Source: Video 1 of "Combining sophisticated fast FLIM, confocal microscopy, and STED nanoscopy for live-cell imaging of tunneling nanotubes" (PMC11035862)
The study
The authors develop gentle, lifetime-based light microscopy to film tunneling nanotubes (TNTs), thin processes that directly connect distant cells, in a living human pleural mesothelial cancer line, H28, which forms two TNT subtypes (TNT1 and TNT2) spontaneously.

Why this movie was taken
It is the two-dye live test of the confocal method. Untreated H28 cells at 37°C carry SPY650-FastAct (F-actin) and LBL-Dye M715 (mitochondria). Both dyes are excited at 650 nm with low laser power, collected on one detector, then separated by fluorescence lifetime and overlaid. The colours are not stated for this movie; from the paper's other overlays, actin should be magenta and mitochondria yellow. Single panel, one field, 86x water objective; 60 frames, one every 3 s, about 3 min. No clock or scale bar is printed. The paper does not say where in this field the TNTs lie.

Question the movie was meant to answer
Can the two labels be told apart and followed over time in living cells, and what do the actin cytoskeleton and mitochondria do in cell bodies and in the processes extending from them?

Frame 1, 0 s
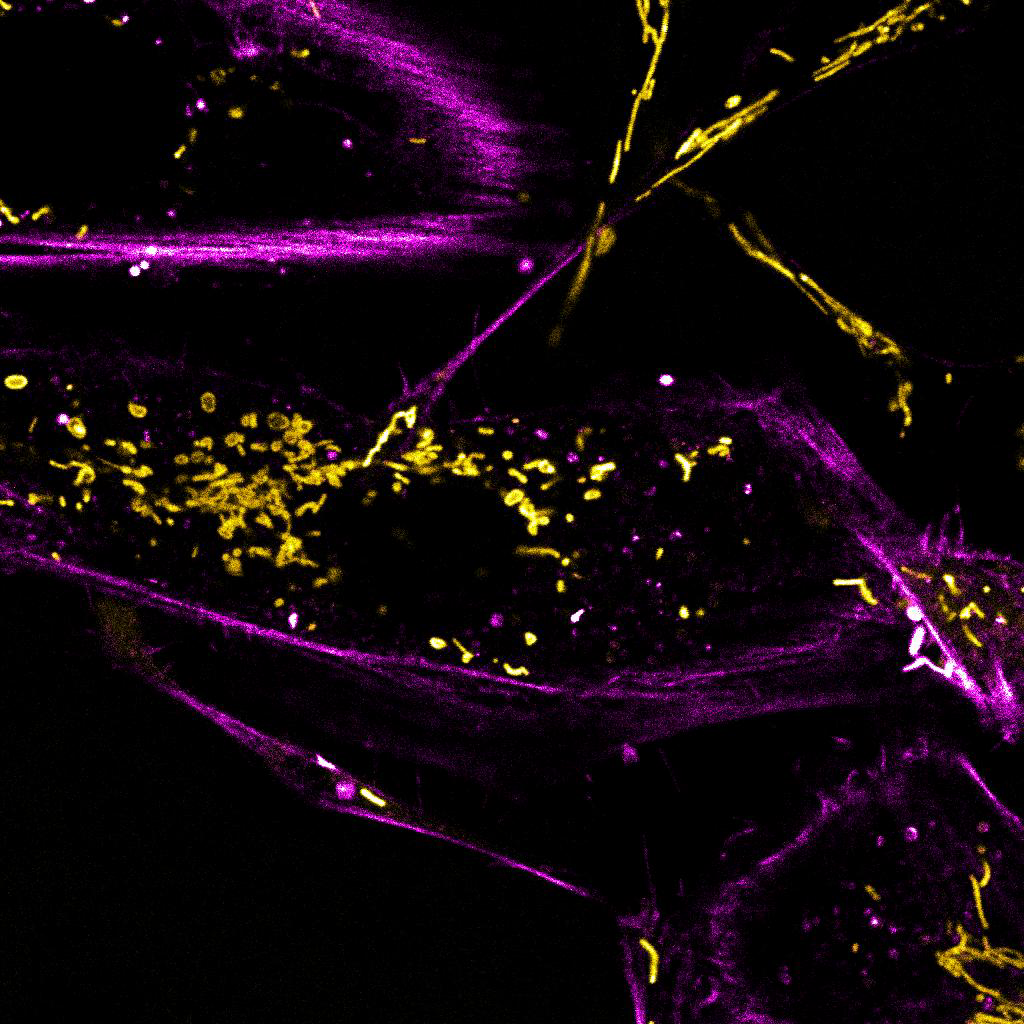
These H28 mesothelioma cells keep their shape with contractile actin bundles and a thin cortex, and they extend actin-supported processes toward neighbours. TNTs are the subset that directly joins distant cells. Mitochondria usually travel long distances on microtubules, which are unlabelled here, while actin supports the process and can tether or move organelles locally. The experiment tests whether lifetime can separate FastAct-labelled actin from M715-labelled mitochondria well enough to follow both in living cells.

The cells are spread and under tension, with thick parallel stress fibres in the upper cell and bundles along the edges of the central one. The central cell's mitochondria are mostly short rods and rings crowded beside a dark oval, probably the nucleus. The rings could be swollen or curled mitochondria, perhaps a sign of stress. In the narrow extensions at upper right, mitochondria are instead long and aligned with the axis, as confinement and microtubule tracks would favour. One straight actin-rich process splays where it meets the central cell. The elongated mitochondrion at its base has a hooked tip and a short side arm; whether it is entering is unknown. The thin process below already holds a short mitochondrion, and beside it a rod carrying both signals, in a widened stretch. A single optical section cannot show which processes are open-ended TNTs. Most structures separate cleanly, but a few bright bodies saturate in both signals, through overlap or imperfect unmixing.

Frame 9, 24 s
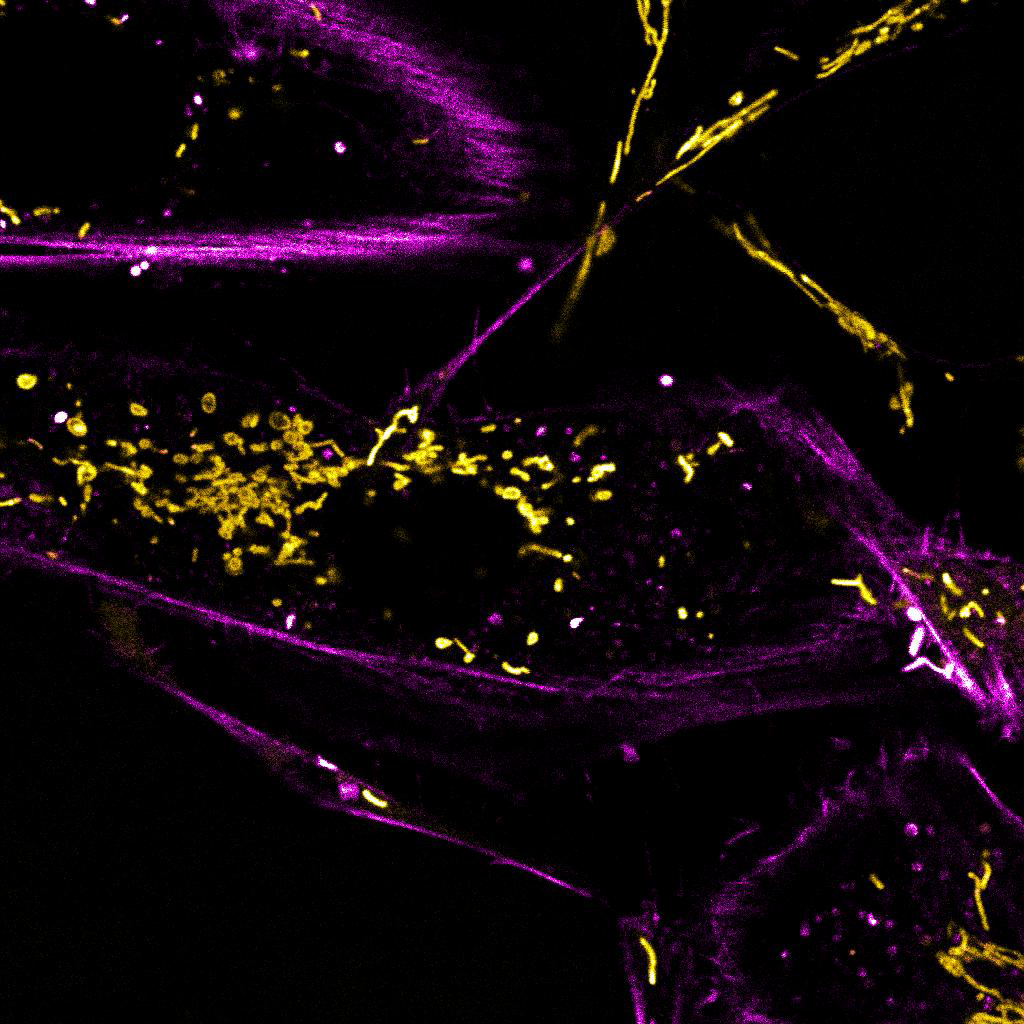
The actin scaffold holds steady while mitochondria make small, individual movements inside it. The stress fibres, edge bundles and straight process barely change shape over 24 s, as expected of bundles under sustained tension, although unchanged shape does not rule out filament turnover.

At the end of the central cell beyond the main mitochondrial cluster, one ring-shaped mitochondrion stays nearly still for about 12 s, then shifts toward the cluster and becomes rounder while its neighbours hold their places. That pause-and-go, without shared drift, suggests brief motor pulling or release from a tether, though cytoplasmic forces could also do it. In the upper-right extension, several mitochondria edge away from the crossing. One long organelle there ends short of a small fragment; the gap between them was already present at 0 s and only widens slightly. The fragment may be a separate mitochondrion, or a piece of the same organelle joined by a segment too thin or too tilted to show.

The mitochondrion at the process base bends slightly but does not enter, and those in the lower process barely move, so no intercellular transfer is visible.

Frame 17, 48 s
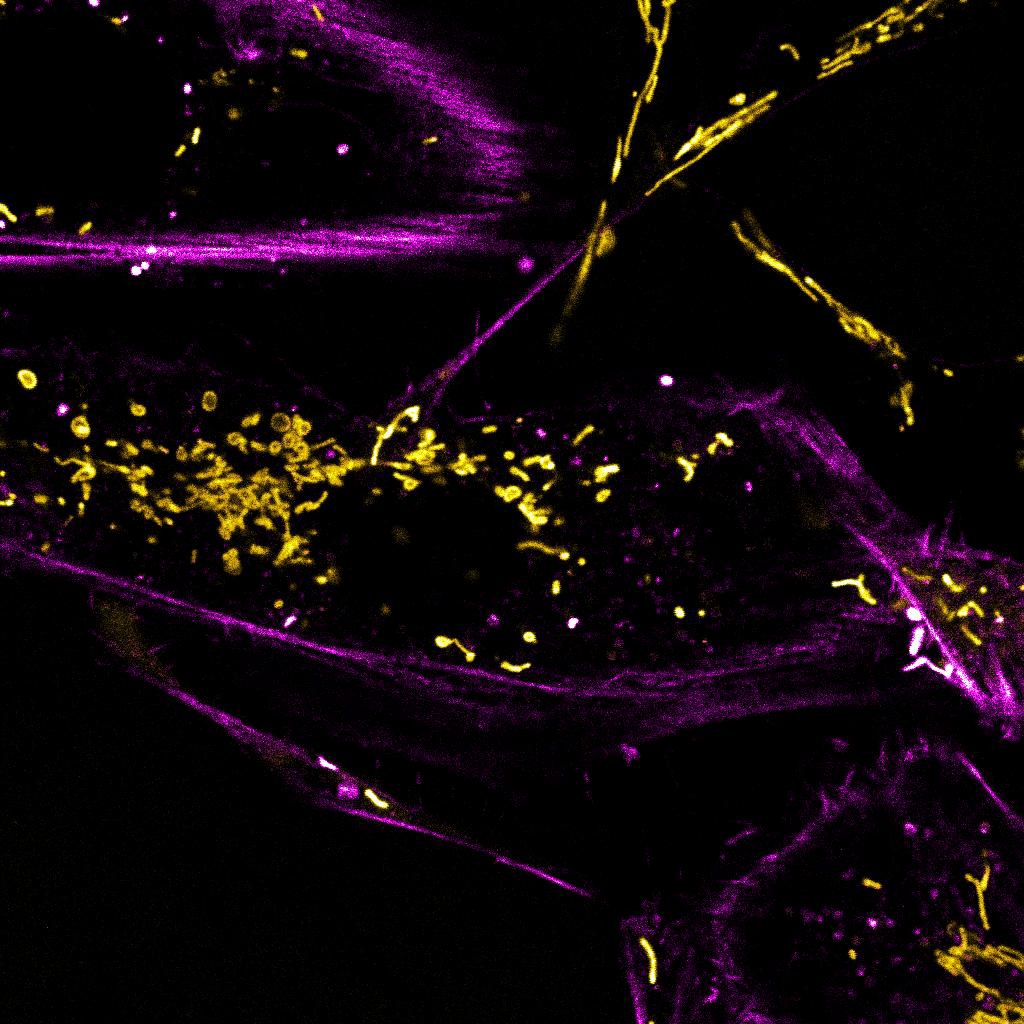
The mitochondria keep making small local rearrangements while the actin scaffold carries the load unchanged. In the extension beyond the crossing, the small fragment stays apart from the long organelle until about 42 s, then shifts toward it and the two form one unbroken strand at 45-48 s. A fragment that moves and docks was probably a separate mitochondrion, so end-to-end contact or fusion is likely, although a hidden connecting segment coming back into view would look similar. In the descending extension, the faint link across the strand's bend fades and a gap opens, through thinning, separation or loss of focus.

Elsewhere, two short neighbouring mitochondria in the upper cell change length and tilt but keep nearly the same spacing, and a free rod in an upper-right extension bends. Neighbours move differently, which fits local motor pulling, tethering and cytoplasmic forces better than flow carrying everything together.

The mitochondrion at the process base curves a little more but stays beside the root, and those in the lower process hardly shift. Holding position for 48 s suggests tethering or confinement, and there is still no sign of transfer.

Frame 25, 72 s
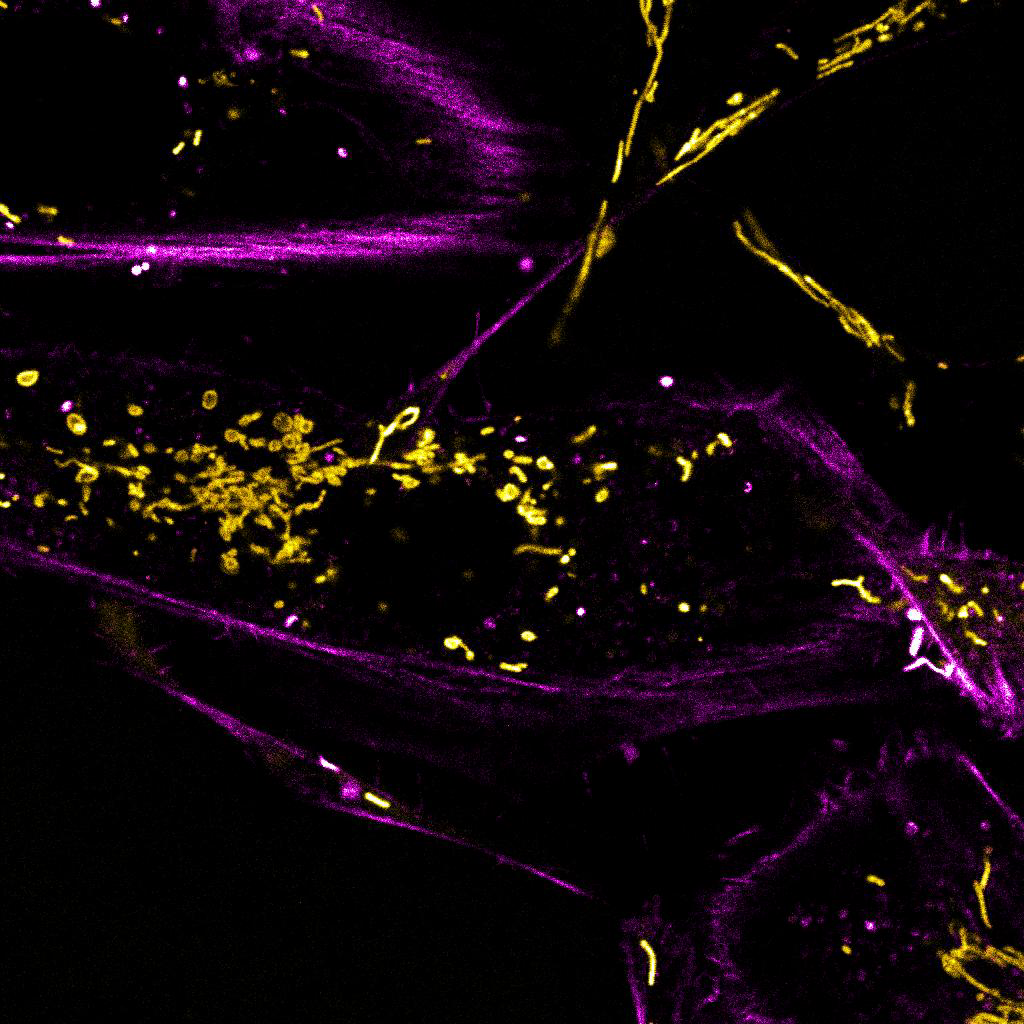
The mitochondrion at the process base is curling back on itself while its lower end stays near the strand beneath it. Its hooked tip lengthens from about 63 s and bends round until it meets the organelle's own short side arm, making a lasso by 69-72 s. One end is probably tethered while a motor or bending stress drives the free end. The loop makes curling a plausible origin for some of the central cell's rings, though swelling could still explain others. Contact between tip and side arm does not prove they have fused. From about 60 s a small mitochondrial punctum stands out where the splayed root narrows into the process; it stays in place, so it may be a held organelle or one that came into focus.

In the upper cell, a mitochondrion slides toward the lower stress-fibre bundle and turns along it, mostly after 63 s, as brief motor pulling could do. Beyond the crossing, the newly joined tip withdraws from the junction by about 57 s.

The lower process's mitochondrion straightens in place. Farther along that process, one thin stretch loses about 40% of its actin signal while the thick bundles lose only a few per cent, through local actin loss or drift out of focus. The main bundles hold, and no transfer is visible.

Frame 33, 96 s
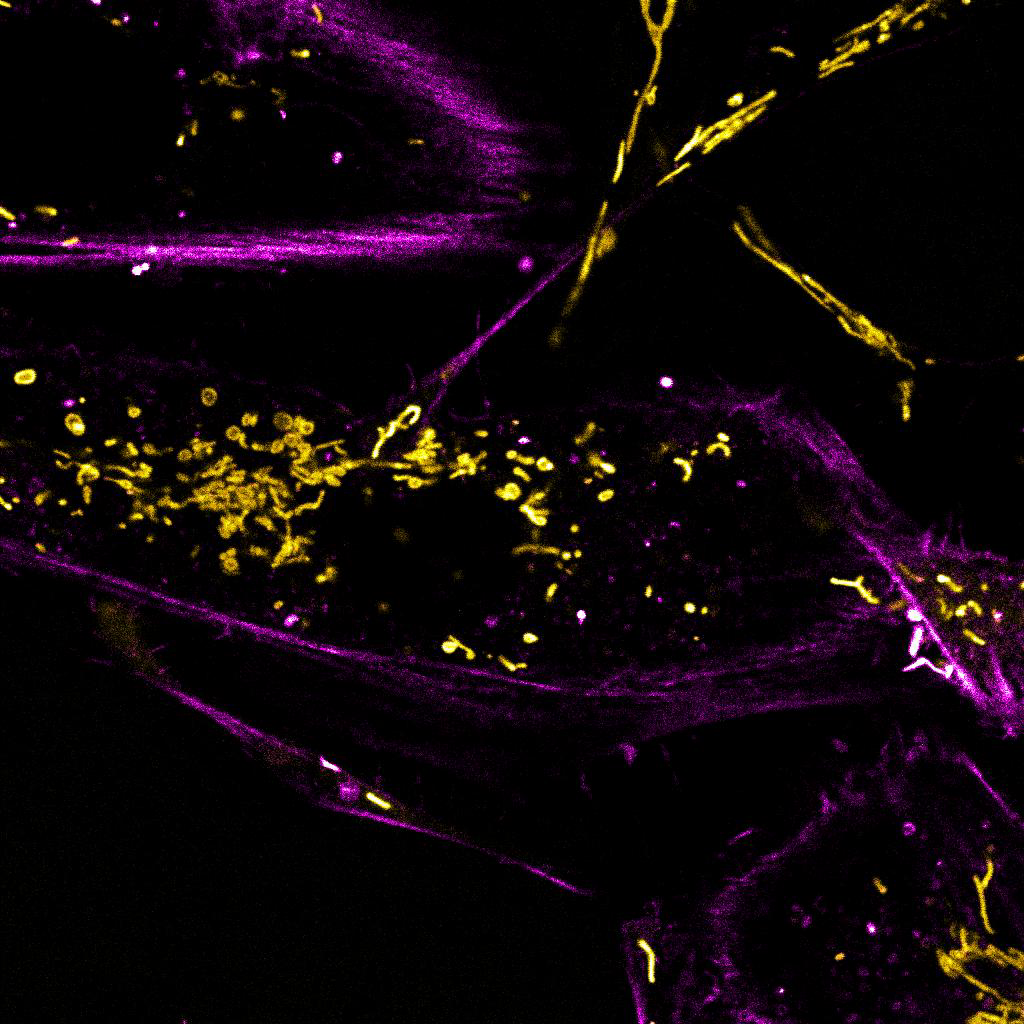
The mitochondrion at the process base repeatedly opens and recloses its loop rather than sealing into a ring. The free tip swings clear of the side arm by 75-78 s, stays apart through 84 s, touches it again near 90 s and is separated by a small gap at 93-96 s. This argues against lasting fusion at 72 s. The lower end also shifts, lifting off the strand beneath it by about one organelle width after 84 s, so any tether there is compliant or moving.

Beyond the crossing, the long organelle breaks at 78 s, much farther from its tip than the earlier gap, and the front piece stays separate through 96 s. Fission is plausible, although two overlapping organelles sliding apart or a segment leaving focus could look the same. In the upper extension, the side branch at the mitochondrial fork merges into a broad web in the crotch at about 84-93 s. In the descending extension, the strand tip narrows its gap to the lower fragment, while a nearby punctum moves toward the bend, perhaps by short-range transport.

The lower process's mitochondrion stays put, but its thin stretch keeps losing actin signal. The main bundles barely change, and no transfer is visible.

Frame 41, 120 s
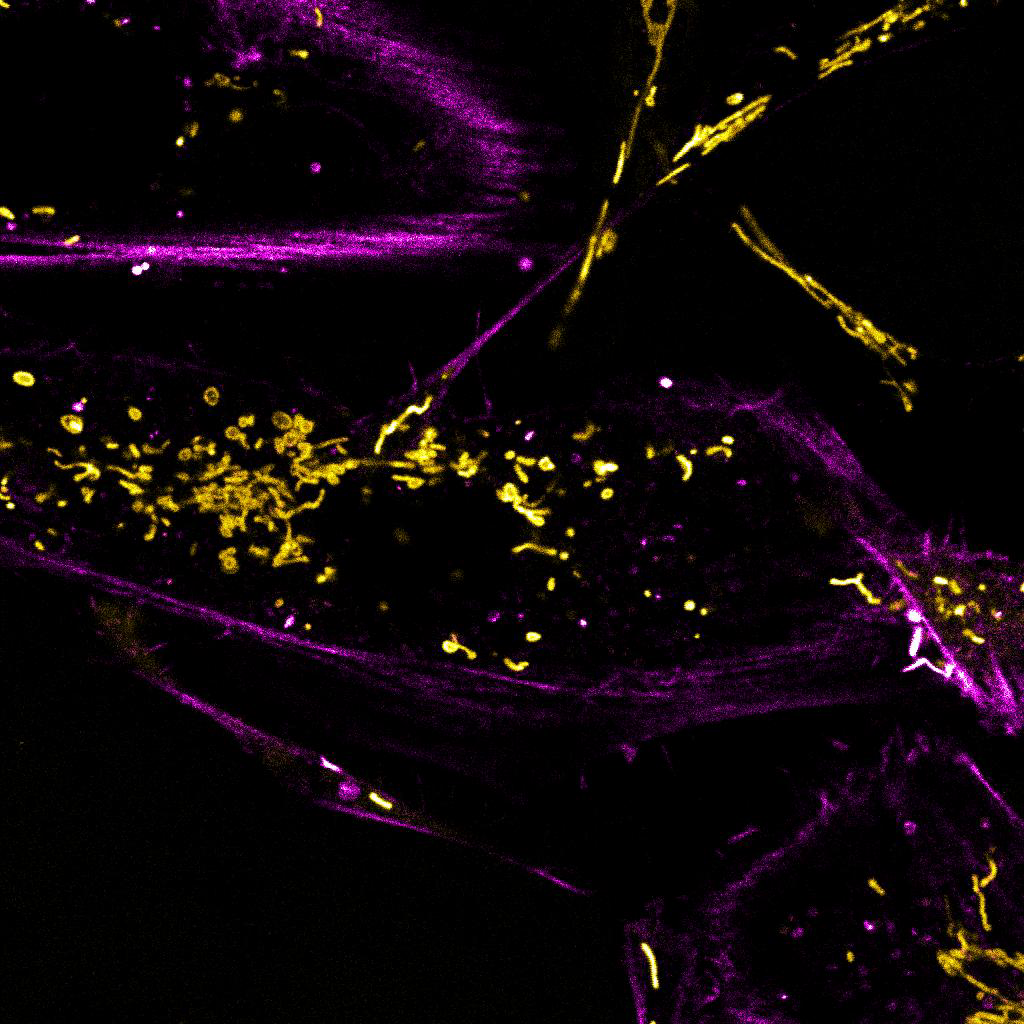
The mitochondrion at the process base has unfolded, and its free end now points into the splayed root of the process. The loop is still present at 99-102 s, its bend flips at 105 s, and by 108 s the free end points outward. The tip reaches farthest at about 117 s, thin and dim, then draws back slightly by 120 s. The lower end drifts the same way by roughly one organelle width, so a little of the advance is the whole organelle moving. The reversal shows the curl was a temporary bend rather than a sealed ring. A motor pulling the tip along a microtubule could drive it, though elastic recoil after the tip was released would look similar. The tip has not reached the straight shaft, so this is an approach, not transfer.

In the upper cell, a punctum bright in the actin signal travels steadily away from the arc of stress fibres while its mitochondrial signal weakens. It is probably a vesicle carried by motors, with actin on its surface or dye trapped inside.

The forked strand in the upper extension loses about 30% of its mitochondrial signal while neighbouring organelles keep theirs, and the web in its crotch spreads. Dye loss, thinning or drift out of focus could explain this. In the descending extension, the punctum reaches the strand tip by about 108 s and the lower fragment sends out a thin strand, but fragment and tip stay separate. The lower process's thin stretch has lost most of its actin signal; the main bundles still hold.

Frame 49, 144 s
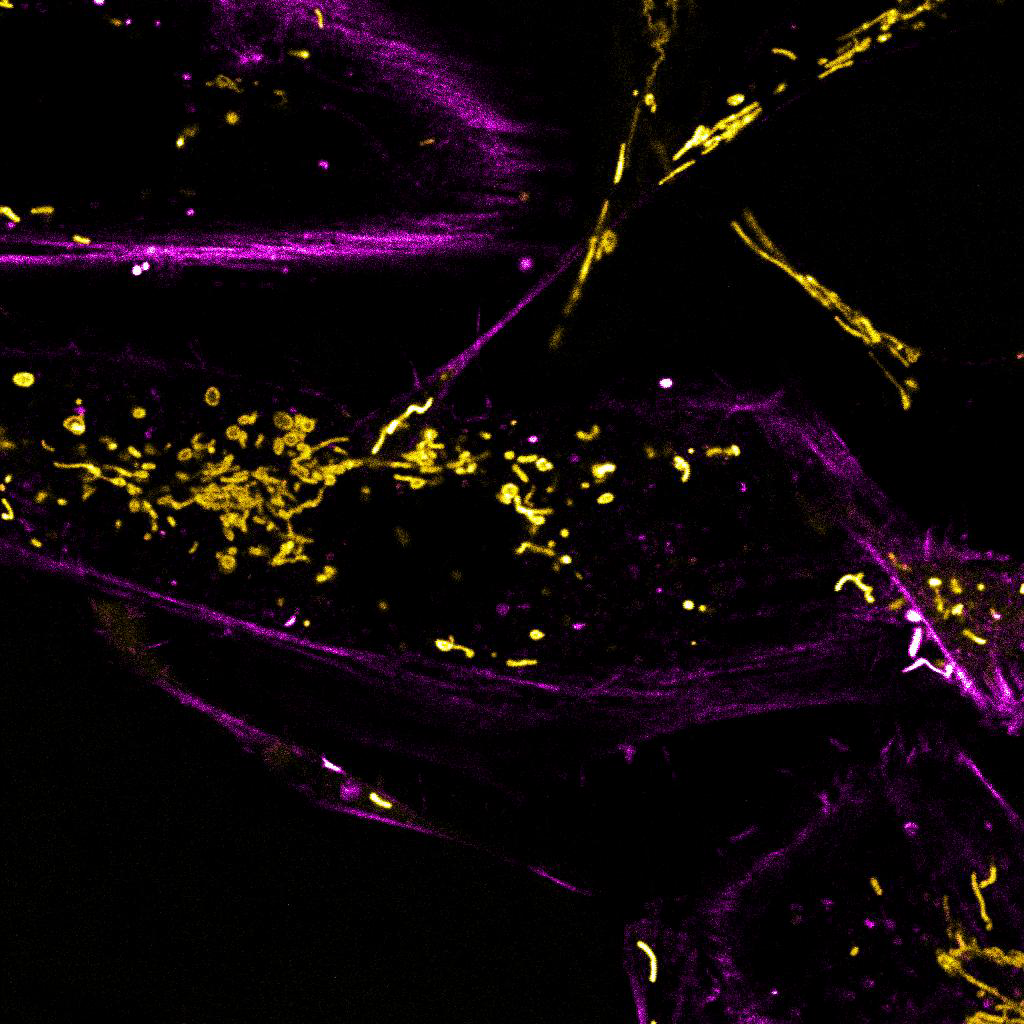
In the upper extension, the forked mitochondrial strand buckles: it is smooth or gently curved through 141 s and zigzags by 144 s, after losing another third of its signal since 120 s while adjacent organelles keep theirs. Sudden slack or compression of a weakened tubule could do this. A fall in membrane potential, light stress or a shift in depth could contribute to the dimming, and the movie does not separate them.

The mitochondrion at the process base moves back and forth without net entry. Its tip retracts and crumples through 138 s, then extends again by 144 s to about where it was at 120 s, while its lower end changes little. Steady hauling into the process is therefore unlikely; intermittent pulling opposed by elasticity or a tether fits better.

At the end of the central cell near the rods with both signals, another mitochondrion bends from about 129-132 s as its free arm arches into a hook, while the end nearest the actin-rich edge stays put. Nearby, a hooked chain flattens into a row.

In the descending extension, the thin strand from the lower fragment now reaches back toward the main bundle, by extension, overlap or return to focus. In the upper cell, the mitochondrion on the lower stress-fibre bundle slides along it, and the actin-signal punctum edges back toward the arc. The main actin bundles hold, without visible transfer.

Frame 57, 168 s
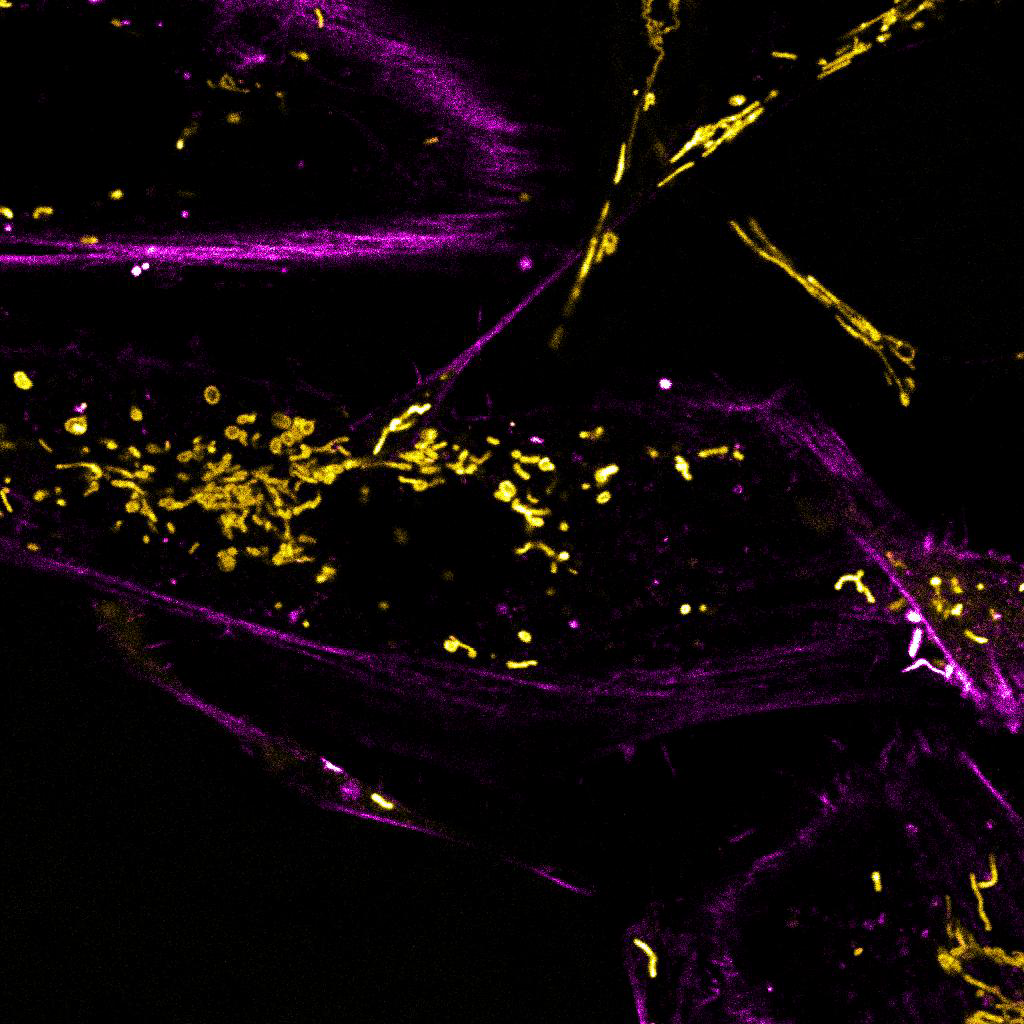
Directed transport now stands out against the local bending: in the upper cell, a short mitochondrion runs toward the lower stress-fibre bundle. It is absent at 153 s, already separate from another mitochondrion at 156 s, and covers about five of its own lengths by 168 s without reversing, while nearby organelles stay put. A motor carrying it along an unlabelled microtubule is the likeliest cause. The neighbour does not shrink as it appears, so it more probably came into the focal plane than split off.

The mitochondrion at the process base makes one more forward reach at about 147 s and then draws back. From 159-162 s a side arm brightens and lengthens from its middle, giving a forked outline by 165 s, while the main tip keeps pointing into the root. The organelle is therefore branching, or a second mitochondrion is sliding along it, rather than folding double.

The actin-signal punctum resumes drifting away from the arc but dims, probably leaving focus. The upper extension's strand stays zigzagged. In the descending extension, a strand tip curls into a small loop. The main actin bundles hold, and no transfer is visible.

